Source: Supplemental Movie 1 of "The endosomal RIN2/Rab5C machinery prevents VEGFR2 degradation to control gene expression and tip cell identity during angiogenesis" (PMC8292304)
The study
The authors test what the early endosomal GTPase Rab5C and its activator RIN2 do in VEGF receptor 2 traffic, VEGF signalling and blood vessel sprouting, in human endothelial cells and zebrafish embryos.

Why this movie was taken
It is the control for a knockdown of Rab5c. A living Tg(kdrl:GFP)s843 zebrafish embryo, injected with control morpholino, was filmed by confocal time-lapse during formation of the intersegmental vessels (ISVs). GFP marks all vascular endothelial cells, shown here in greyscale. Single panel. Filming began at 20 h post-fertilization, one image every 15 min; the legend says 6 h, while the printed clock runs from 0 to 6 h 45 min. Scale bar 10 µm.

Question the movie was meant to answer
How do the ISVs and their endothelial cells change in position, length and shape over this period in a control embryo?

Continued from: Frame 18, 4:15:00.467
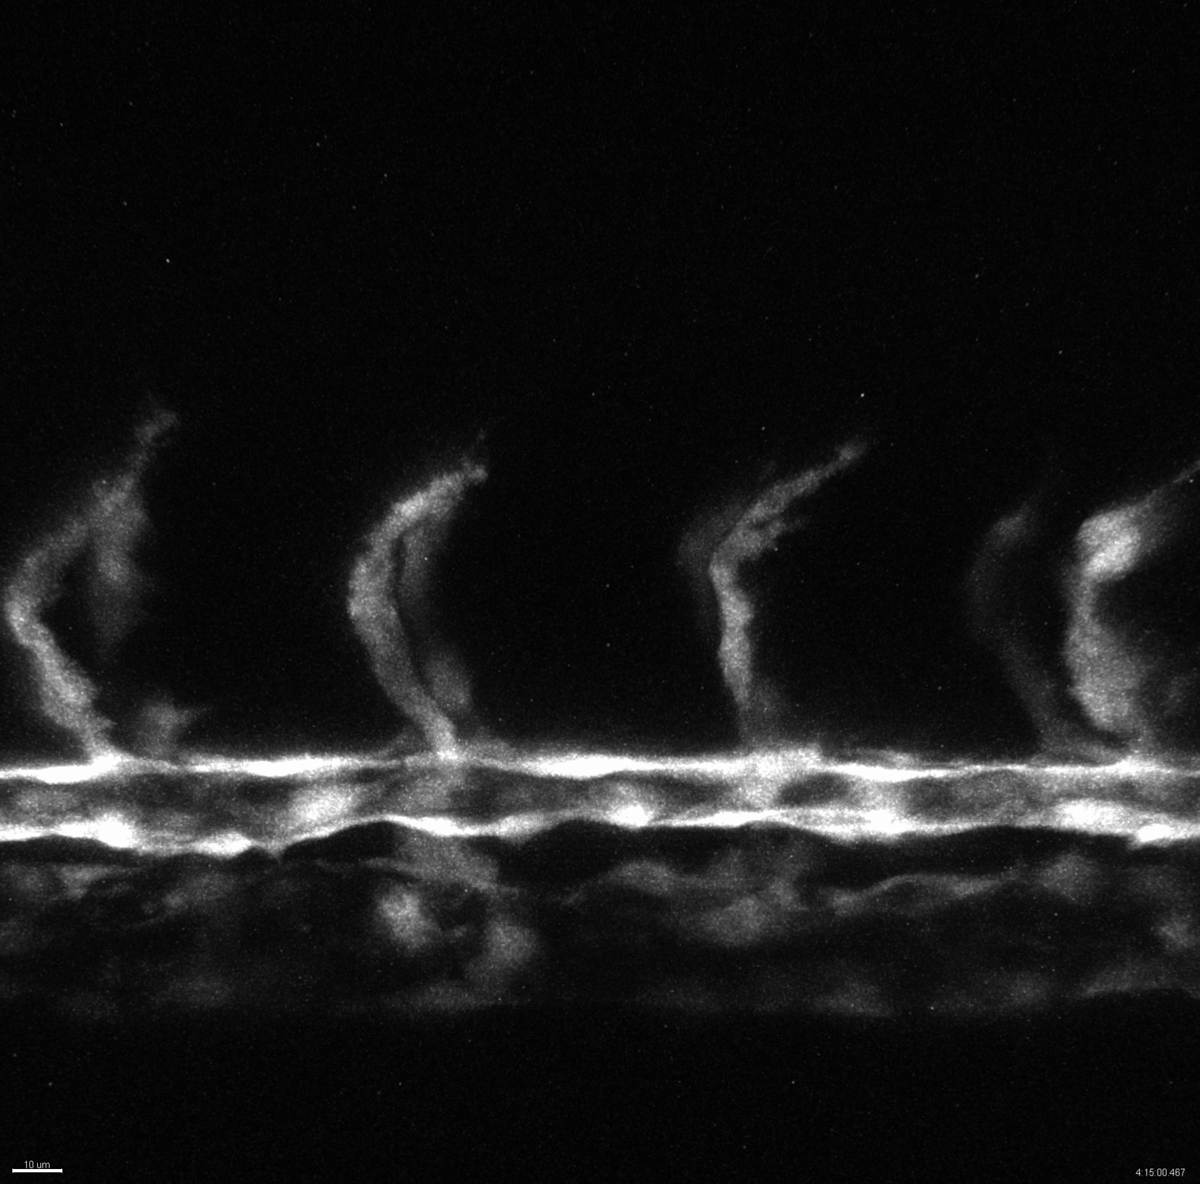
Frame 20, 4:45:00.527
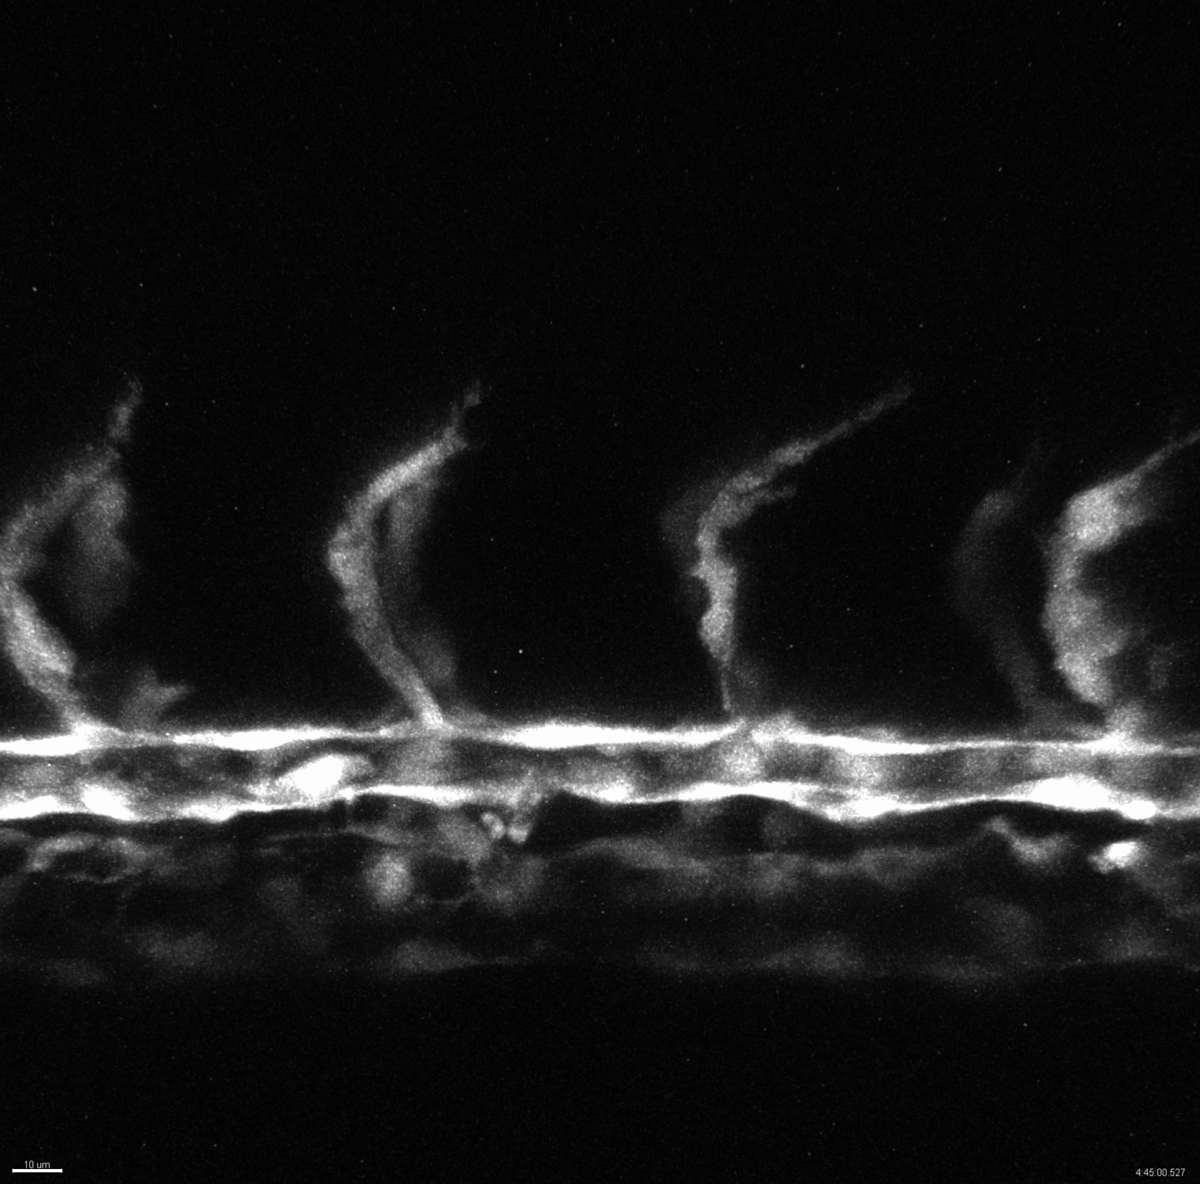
Tip cells are advancing by extending and selecting thin processes. The second sprout's tip forks, then its dorsal branch becomes the leading one, reaching about 4 µm higher above the aortic roof than the earlier spike. The third gains roughly 6 µm in height and more along its oblique path, while its stalk base narrows to a thread, probably as cell material moves dorsally. The first sprout's tip turns more upright with little net gain.

The aortic floor is also active. Below the fourth root, a bright, compact body appears against the floor and then lies separated from it by a dark gap, while the bright thickening in the wall above stays in place. It is the clearest candidate yet for ventral departure, though a shed fragment would look the same. Between the second and third roots, a protrusion resolves into small rounded bodies, possibly blebs or fragments of a dying cell; GFP alone cannot distinguish these.

Under the second root, one of the two compact bodies now lies closer to the floor, so steady ventral migration does not explain it. Thin processes around a dark space there could be early venous lumen.

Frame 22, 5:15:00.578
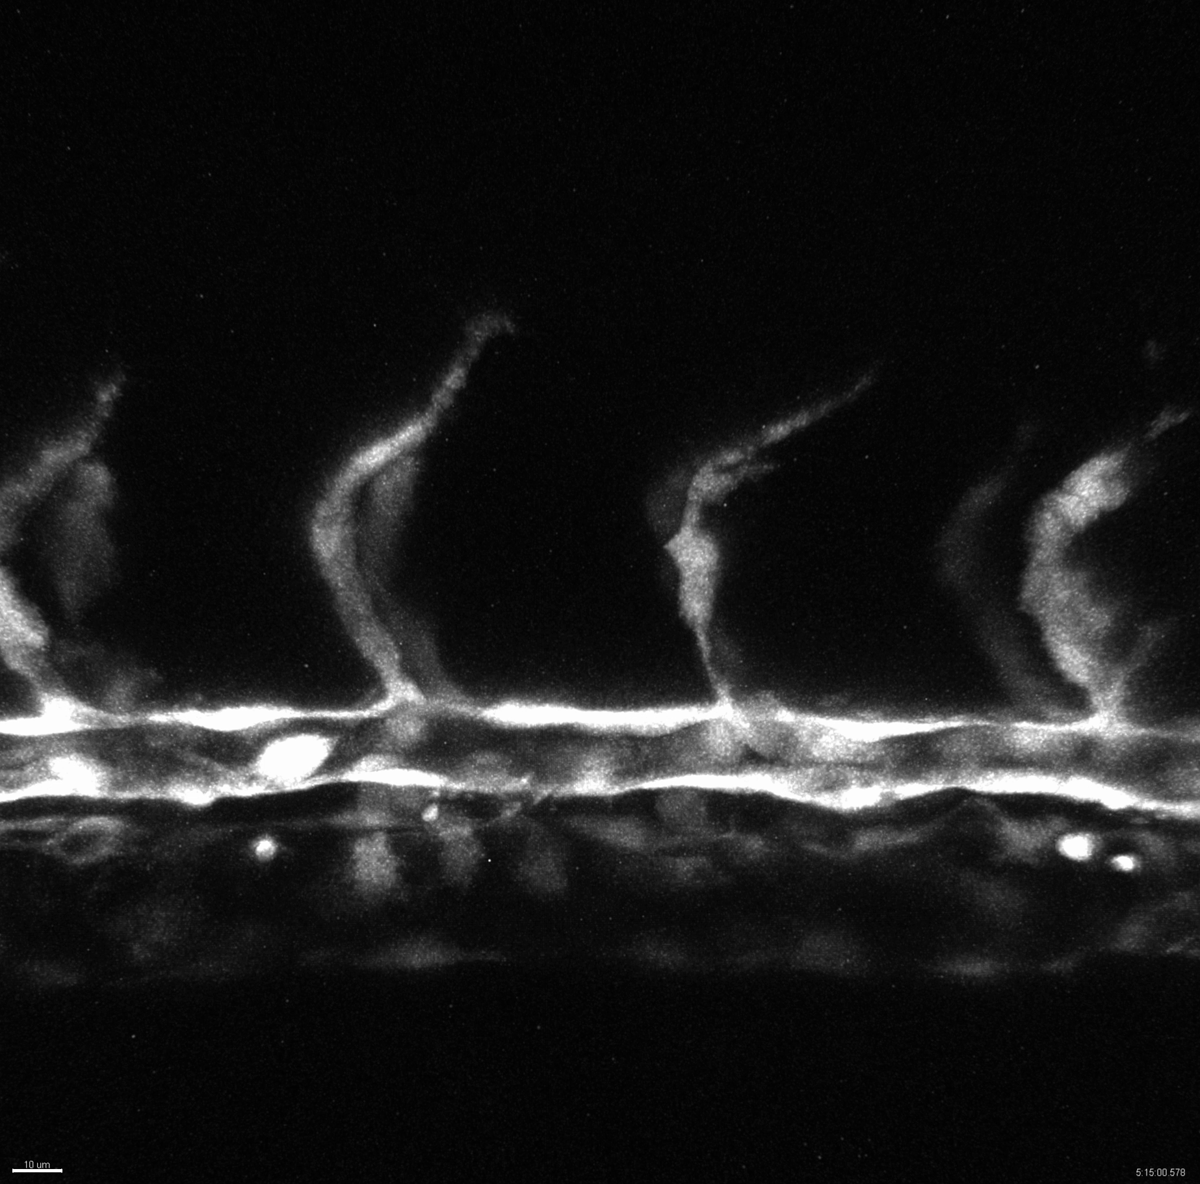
Tip cells are advancing unevenly, and the second sprout now leads. Its selected dorsal process gains about 10 µm above the aortic roof, fills out and ends in a small, bent tip, fitting cytoplasm following a chosen route. The third tip gains hardly anything while its lower cell body becomes compact, about 3 µm farther from the roof above a still-attached thread, probably redistributing toward the tip. The first tip drops a few micrometres, so advance includes retraction. The trunk's own shift is excluded. The aortic walls also move apart, from about 12 to 14 µm, which fits an opening lumen although GFP does not show flow.

Beneath the fourth root, the compact body becomes two bright, rounded bodies of unequal size. This weakens my earlier reading of venous departure: fragmentation of a dying cell fits well, though division or a second cell is possible. Between the second and third roots, the beads first hang from the aortic floor above a bright sphere, then dwindle to one remnant. A similar sphere now lies about 40 µm along the trunk; it could be carried debris or another cell. GFP cannot settle this.

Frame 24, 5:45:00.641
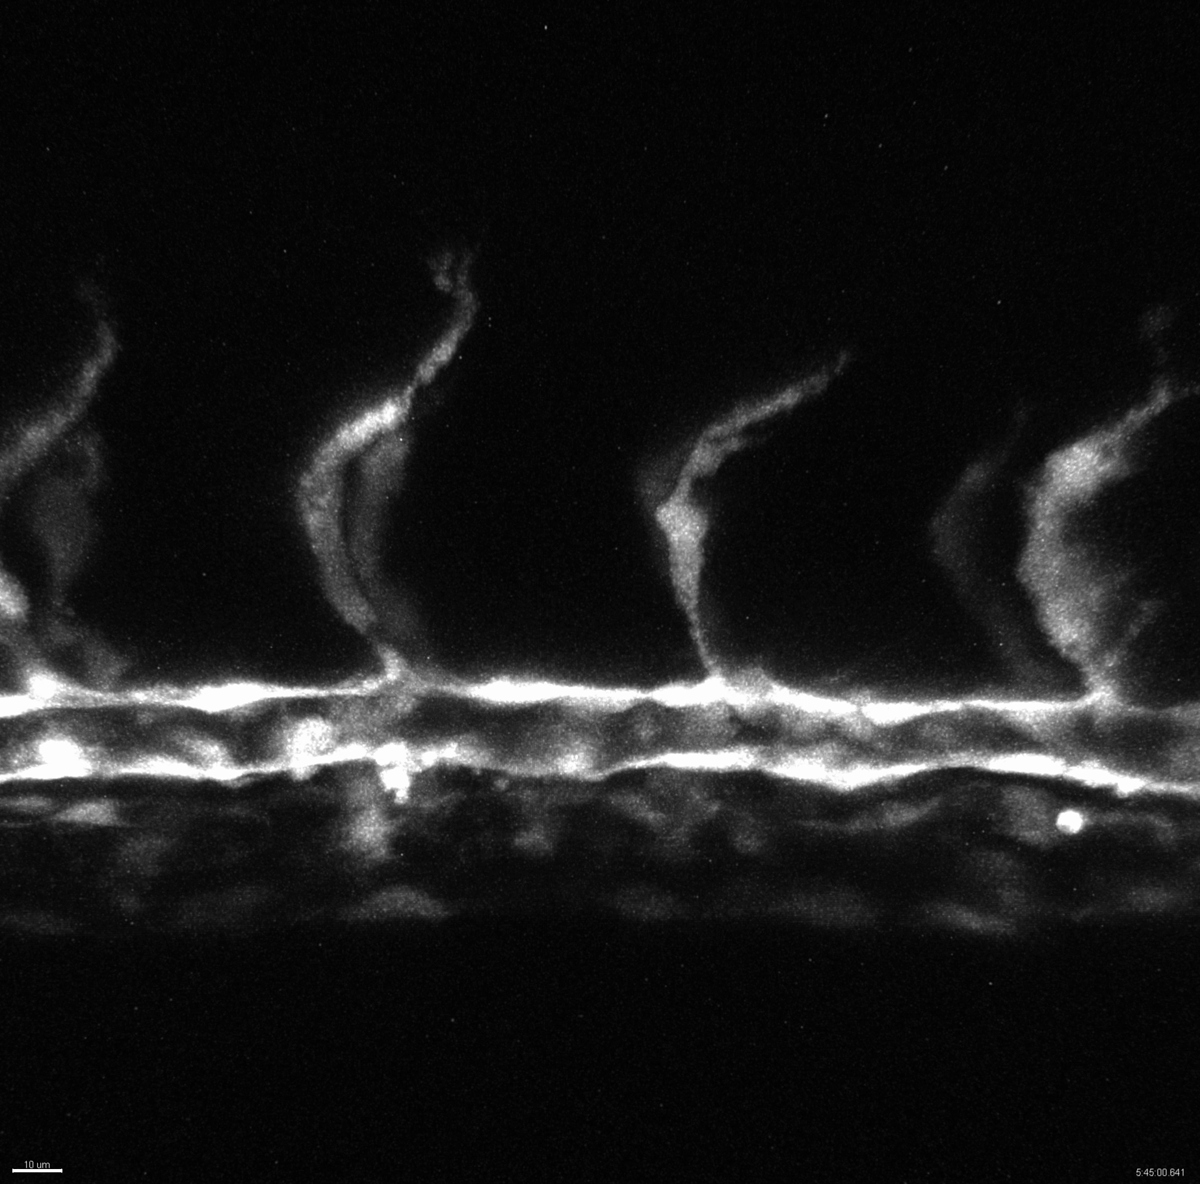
Tip cells keep advancing dorsally, still unevenly. The second sprout leads by another 8 to 9 µm above the aortic roof, and its single bent tip splits into short branches, so it is probing again after a fast run. The sprout thins abruptly just above its bend, possibly where tip and stalk cells meet. The first sprout recovers its earlier loss, gaining at least 5 µm plus a faint wisp, and the fourth fills the gap toward its separate tip signal. The third makes no net advance, its compact body still on a thread. Beside the first sprout, the drop-shaped cell, probably on the other flank, sends a thin tail down to the low, forked sprout, so the two are probably one vessel whose middle had been too thin or deep to see.

At the aortic floor beneath the second root, a new cluster of bright beads appears and persists. A dying, blebbing cell is likely, though GFP cannot prove it. Below the fourth root, the smaller of the two bodies disappears, favouring fragmentation and clearance over division. The bright sphere next appears near the first root, about 45 µm further along at 5:30, and is then gone from view. If it is one object, it moves about 3 µm/min, more like a mobile cell, or debris carried by one, than a cleared fragment. Inside the aorta, the bright oval cell loses its smooth outline and settles against the floor.

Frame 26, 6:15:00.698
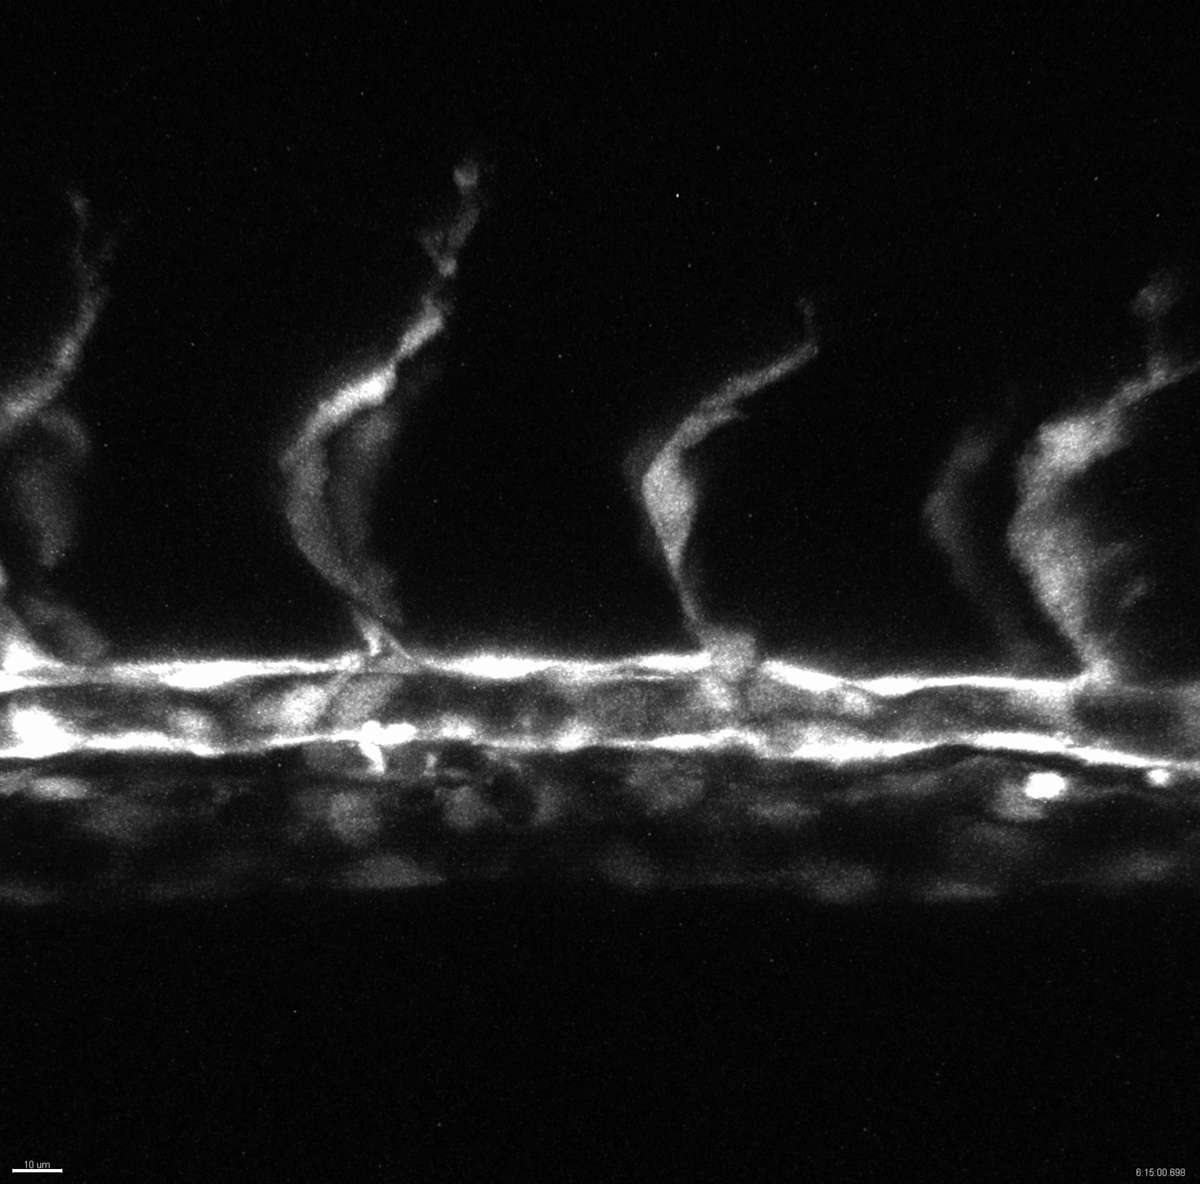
Tip cells are now in their fastest run, and the first sprout has nearly caught up with the second. Excluding the trunk's dorsal shift of about 6 µm, the second gains roughly 12 to 13 µm above the aortic roof: one branch of its split tip becomes a thin spike, then fills to a knobbed end, while the other remains as a side spike. The first sprout's faint wisp becomes a distinct process, gaining about 13 µm and ending roughly 6 µm below the second. The third tip turns sharply dorsal with a thin new process, gaining about 4 µm, and its thread still holds.

At the third root, a rounded GFP-positive cell bulges from the aortic roof, perhaps a follower cell entering the stalk or rounding for division.

Ventrally, the column under the second root loses its link to the floor, leaving a rounded body. The bead cluster condenses into an irregular remnant, consistent with a dying cell. A dark space outlined by GFP nearby could be early venous lumen.

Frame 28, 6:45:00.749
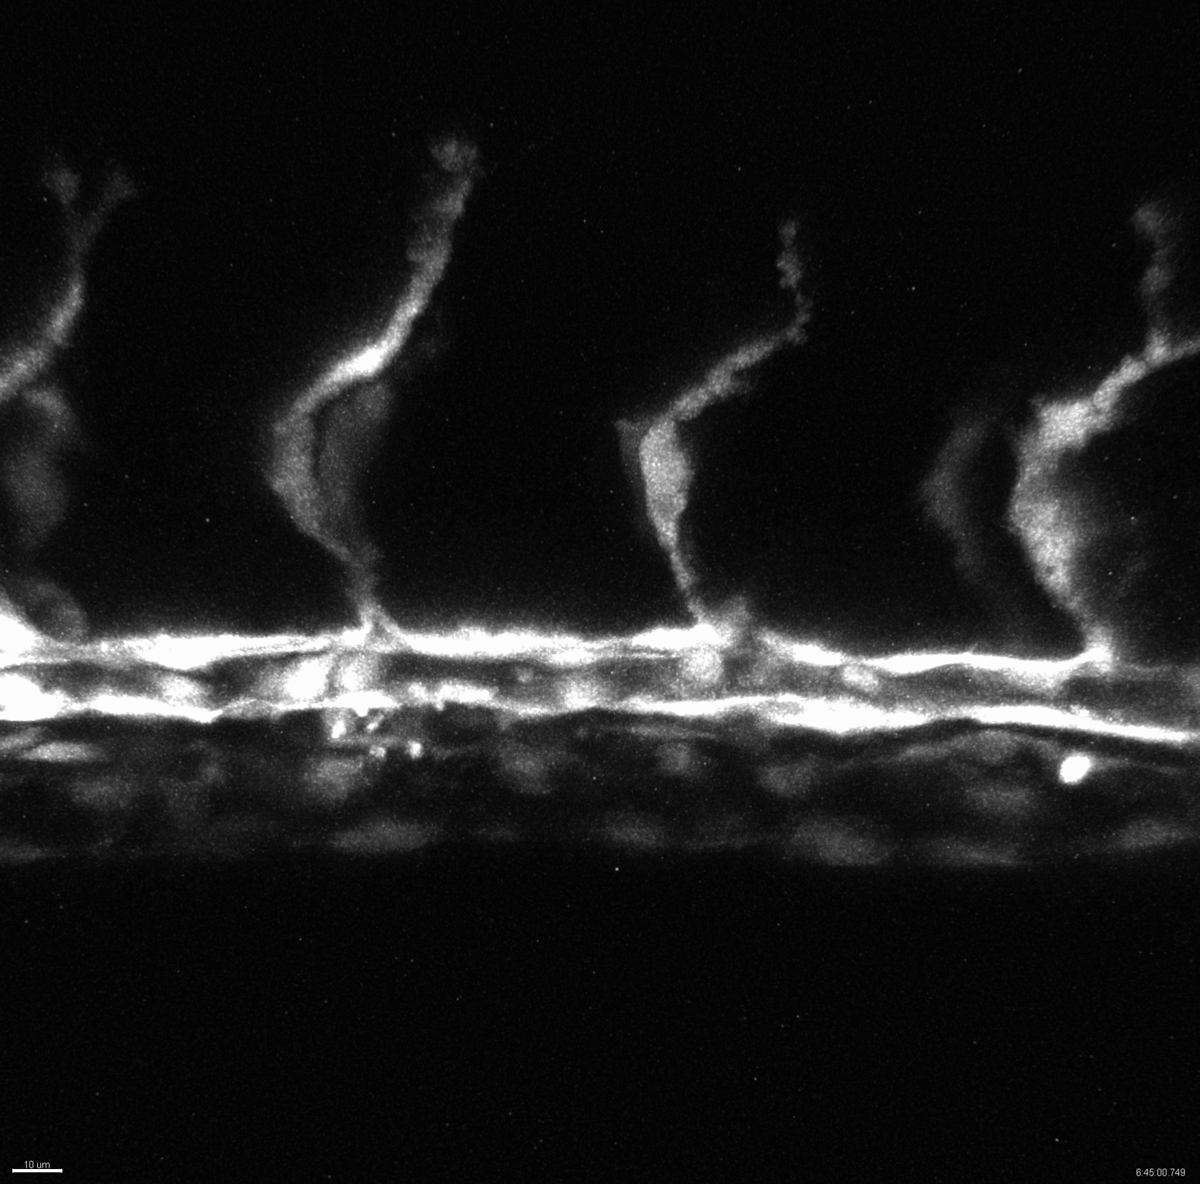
The leading sprouts now consolidate while the slower ones catch up. Relative to the aortic roof, which itself shifts dorsally by about 5 µm, the first and second tips gain at most a few micrometres. The second fills its thin upper segment and absorbs its side spike, while the first spreads into a fork, perhaps testing where to branch along the dorsal side. The third and fourth tips each gain roughly 10 µm as narrow processes lengthen. The third's becomes knobbly, and its basal thread thickens but stays attached.

At the third root, the bulging cell stays above the roof and puts out a blunt dorsal process beside a gap in the wall. A follower cell climbing out, or a new sprout from the other side of the aorta, is now more likely than division, though it has not joined the stalk. Beneath the second root, the remnant scatters into separate beads, strengthening the case for a dying cell. The dark space nearby disappears, so my early venous lumen reading was probably wrong. The aortic walls also draw slightly closer, to about 12 to 13 µm.

Over the movie, sprouts advanced slowly, then sped up, roughly doubling their height to about 85 to 104 µm. Neighbouring tips remain unconnected, so no DLAV has formed.

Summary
Endothelial tip cells climb dorsally from the aorta, presumably guided by somite-derived Vegfa. At 0:00 (nominally 20 hpf), kdrl:GFP already fills one sprout per segment, about 45 to 50 µm tall, with a bend about 30 µm up that probably marks the horizontal myoseptum. Until about 3:00 the tips mostly probe dorsal of this bend, forking and retracting while gaining only about 5 to 10 µm. From about 3:15 to 3:45 they speed up unevenly: a thin process extends, then fills out, probably as cytoplasm follows. The first sprout is tallest until about 4:45, the second overtakes it by 5:00, and the first nearly catches up by 6:15. By 6:45 the tips stand about 85 to 104 µm above the aortic roof, still unjoined. Every followed sprout stays rooted in the aorta, sometimes only by a thread.

Meanwhile the aorta rearranges. Its walls move from about 10 µm apart to 14 or 15 µm, mostly between 4:15 and 5:00, then back to about 12 to 13 µm. Individual internal gaps open and close, and flow is not visible, so a stable lumen is not shown. At the third root, a second cell bulges from the roof by 6:15 and extends a dorsal process by 6:45. Ventral GFP-positive cells become a more continuous band, consistent with vein assembly, although no single cell was seen completing a departure from the aorta. Small dim spheres appear there briefly at 3:15, and bright beads and spheres from 4:30.

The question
ISVs in this embryo roughly double in height, slowly at first (about 2 to 3 µm/h from 0:00 to 3:00), then faster (about 8 to 12 µm/h for the third and second sprouts to 6:45). They change from short, bent sprouts into long, doubly curved ones with slim bases, bulkier cell bodies and thin, forked or knobbed tips. Frames 0:00, 3:00, 4:15, 5:45 and 6:45 show this clearly. Cell-level changes are only partly answered: GFP marks neither nuclei nor borders, so cell number, division and stalk entry remain uncertain. One presumed control cannot show a Rab5C effect, and VEGFR2 traffic is invisible. The companion movie, presumably the knockdown, starts with almost no sprouts, so the two embryos should be compared by stage and rate, not by height alone.

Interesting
1. All sprouts start slowly and speed up around 3:00 to 3:45. A local checkpoint near the myoseptum, such as division of the leading cell there, reported in other embryos [PMC8412281], or semaphorin–PlexinD1 repulsion, could hold them. But the aorta's GFP brightening, the root spacing and the trunk's dorsal shift also pick up between about 2:30 and 3:30, so the whole embryo may simply have been slowed at first, for example by mounting or temperature. The speed-up is clear; its cause is a guess. Label nuclei and the myoseptum, control temperature and compare plxnd1 mutants.

2. Sprout roots move apart: the first-to-fourth distance grows from about 190 to 215 µm, mostly between 2:00 and 3:45, then changes little. Trunk elongation probably stretches the aorta or makes its cells rearrange while it also supplies sprouts. I am fairly sure of the trend, less of the cause; tilting could contribute, and the fourth root lies at the edge of the field early on. Track aortic nuclei and somite boundaries in 3D, and test embryos with impaired notochord elongation.

3. Bright beads beneath the second root (5:30) scatter by 6:45, a bright body persists below the fourth, and a sphere appears to travel along the trunk at about 3 µm/min from 5:00 to 5:30. Endothelial death or shedding is likely but unproven; phototoxicity or morpholino toxicity could contribute. Similar beads collect beneath the aorta in the companion movie, so they do not distinguish the two embryos. The moving sphere could be a macrophage carrying debris. Use an annexin V reporter, macrophage imaging, and uninjected and low-light controls.

